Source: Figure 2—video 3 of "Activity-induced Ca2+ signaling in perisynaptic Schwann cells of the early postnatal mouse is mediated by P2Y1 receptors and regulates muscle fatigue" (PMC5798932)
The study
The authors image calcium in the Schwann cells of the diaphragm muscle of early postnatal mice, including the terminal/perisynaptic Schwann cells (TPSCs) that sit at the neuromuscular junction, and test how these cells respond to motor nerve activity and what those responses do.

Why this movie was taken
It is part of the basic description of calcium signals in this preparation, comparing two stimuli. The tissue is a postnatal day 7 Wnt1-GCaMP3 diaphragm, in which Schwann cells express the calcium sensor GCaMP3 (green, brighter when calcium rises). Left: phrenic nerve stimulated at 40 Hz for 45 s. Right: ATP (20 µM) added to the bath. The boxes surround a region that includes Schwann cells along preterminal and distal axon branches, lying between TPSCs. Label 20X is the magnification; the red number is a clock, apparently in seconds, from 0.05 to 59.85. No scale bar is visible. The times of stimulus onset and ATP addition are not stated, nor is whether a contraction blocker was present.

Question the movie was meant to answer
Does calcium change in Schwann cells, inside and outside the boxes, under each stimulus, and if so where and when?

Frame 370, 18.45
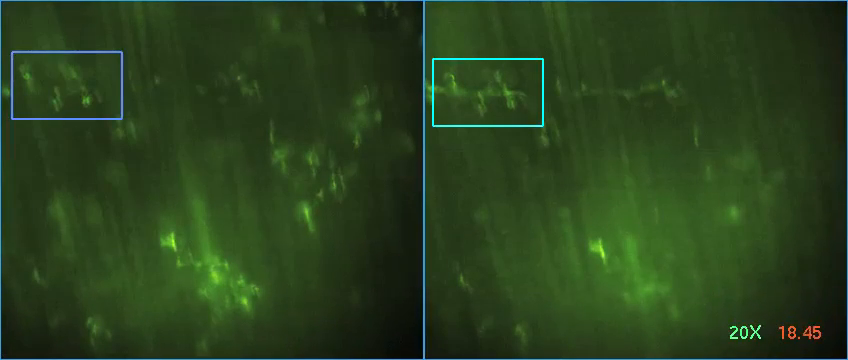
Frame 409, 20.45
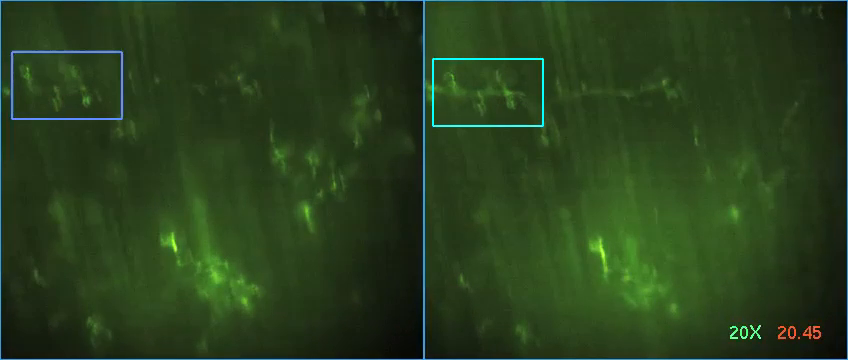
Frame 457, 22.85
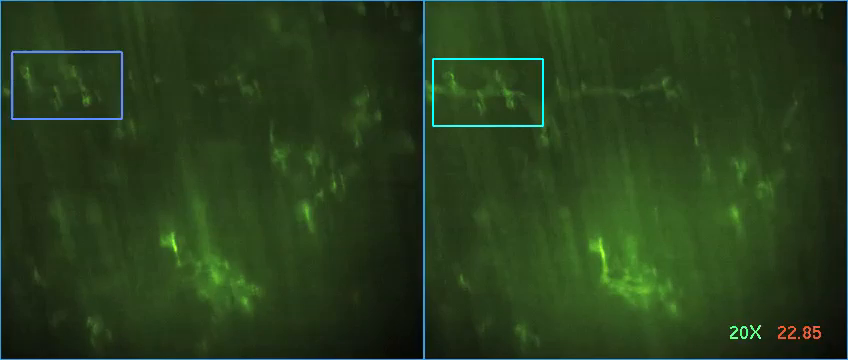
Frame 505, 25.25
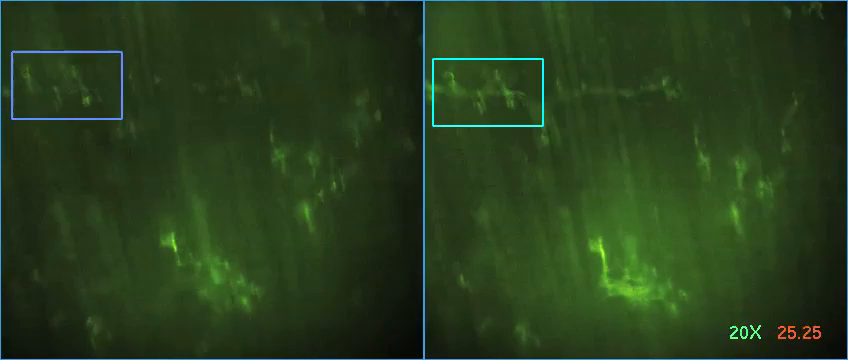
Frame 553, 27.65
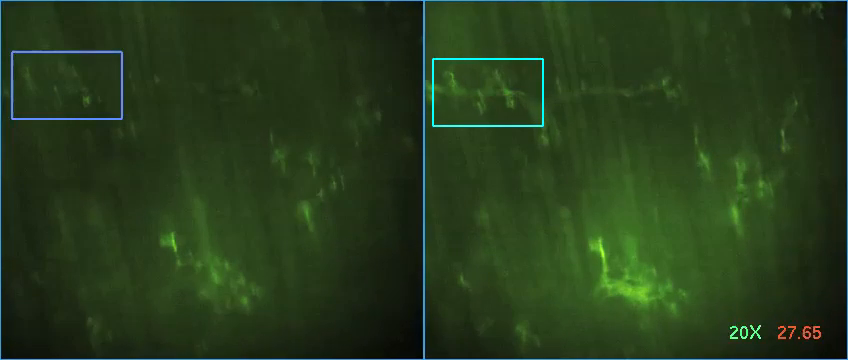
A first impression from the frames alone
Axonal Schwann cells linking the TPSCs answer ATP but not, visibly, 40 Hz nerve firing. Seen: nerve firing lights separate patches with dark gaps between them, while ATP lights the same patches plus continuous strands joining them inside and beyond the box. Inference: axonal Schwann cells have working purinergic calcium signalling but receive too little transmitter during firing. Terminal release, diffusion limits or nucleotide breakdown could confine the signal to the synapse. The comparison is made within one field, so missing cells or missing sensor cannot easily explain it.

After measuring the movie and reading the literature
Nerve-following glia answer ATP, not nerve firing
In one field of young mouse diaphragm, firing the motor nerve raises calcium in the glia sitting on the synapses, whereas adding ATP also lights the strands of glia between synapses, as the paper's own legend for this movie already says.

At the newborn mouse neuromuscular junction, terminal Schwann cells cap the synapse, and other Schwann cells follow the fine axon branches between synapses. The first reader saw that nerve firing lights separate patches, whereas ATP lights the same patches plus the strands joining them. In this one field that is correct.

The experiments that would explain it, such as blocking nucleotide breakdown or puffing graded ATP on a strand, are not in the movies and cannot be replaced by measurement. Only the pattern is shown here.

The two halves show one field, offset by a few pixels with slight stretch, and neither drifts. At 10 of 11 hand-placed strand points the nerve response was at most 0.10 of the ATP response, while at 8 of 8 neighbouring terminal-cell points it was 0.78 to 1.80. The points lie on about four strands and are not independent. One strand point spoke against the claim, with a ratio of 0.64; it lies near a nerve-responsive spot and may be terminal-cell tissue. Two others rose marginally above silent sites, at 0.06 of the ATP response. On the clearest strand, ATP gave +11.8 and nerve +0.6, within the empty-site spread of 0.55. Adding scaled ATP signal back shows that a rise above about 15% of the ATP response would have been found there, but a smaller one could be missed.

Three other movies show punctate nerve responses, judged by eye and with some blurred bands. None contains ATP. Muscarine lights bands in mutants lacking P2Y1 receptors and strands in normal muscle (Fig 3A). The contrast is therefore better read as bath-delivered against synaptically released agonist than as special to ATP.

The likely reason, inferred, is that transmitter released at terminals does not reach the strand cells at an effective dose. The identity of the strand cells rests on the authors' legend and on labelled branches in Figure 1. A direct purinergic receptor on them is not shown, because their rise could follow that of terminal cells.

The source paper states the finding outright: the legend of this movie says the boxed axon-associated Schwann cells respond 'to ATP but not nerve stimulation', and the Results add muscarine. The observation is real and already reported, so it scores low.

What remains is small. With ATP, 10 of 10 strand points lag a terminal cell on the same strand by 1.4 to 10.2 s. Yet some terminal-like points elsewhere rise as late as 24 s, and ATP arrived unevenly, so this is a lead only.

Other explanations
1) Strand out of focus or without sensor in the nerve recording: 5%; 8 of 8 adjacent TPSC points are bright there, fields register to a few px.
2) A true but weak nerve-evoked strand rise (below about 15% of ATP): 15%; two points marginally exceed silent sites, the outer strand does not.
3) Strand response to ATP is secondary to TPSCs, or needs a higher dose or slower access: 35% as an added component; 10 of 10 local lags fit, but ATP arrived unevenly over about 10 s.
4) Strands are TPSC processes or deeper glow rather than axonal Schwann cells: 15%; Fig 1 shows labelled branches joining synapses, but no marker was imaged in this field.
5) Nucleotide breakdown as the specific cause: cannot tell. Neostigmine lets mutant TPSCs respond to nerve, which concerns ACh, not ATP.

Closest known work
PMC5798932 (source, opened): nearest, the same finding from the same movie. What is left here is measurement only: point counts, a detection limit on one strand, and the local ATP lag.
PMC10224840 (opened at passages): places NTPDase2 near mammalian endplates; makes breakdown plausible; nothing on axonal Schwann calcium in passages read.
PMC4876115 (not opened; abstract): ATP from injured neurons activates Schwann cells; injury, not firing.
PMC6251093 (not opened; abstract): ATP acts on nerve Schwann cells via P2Y2; growth readout.
Jahromi 1992 and Reist and Smith 1992, cited by the source, were not opened.

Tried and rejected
Faint nerve ridge on the outer strand (0.66 in a row profile): not kept as a response; within empty-site spread and not time-locked. First WT window for fig3-video1 fell after onset and showed decay; redone at detected onsets. Near-255 pixels on the right are most likely the drawn box and label (inference). Duplicate frames (54 left, 9 right of 599 steps) do not affect averages. My earlier lag of 2-7 s is replaced by the per-point range in a check.

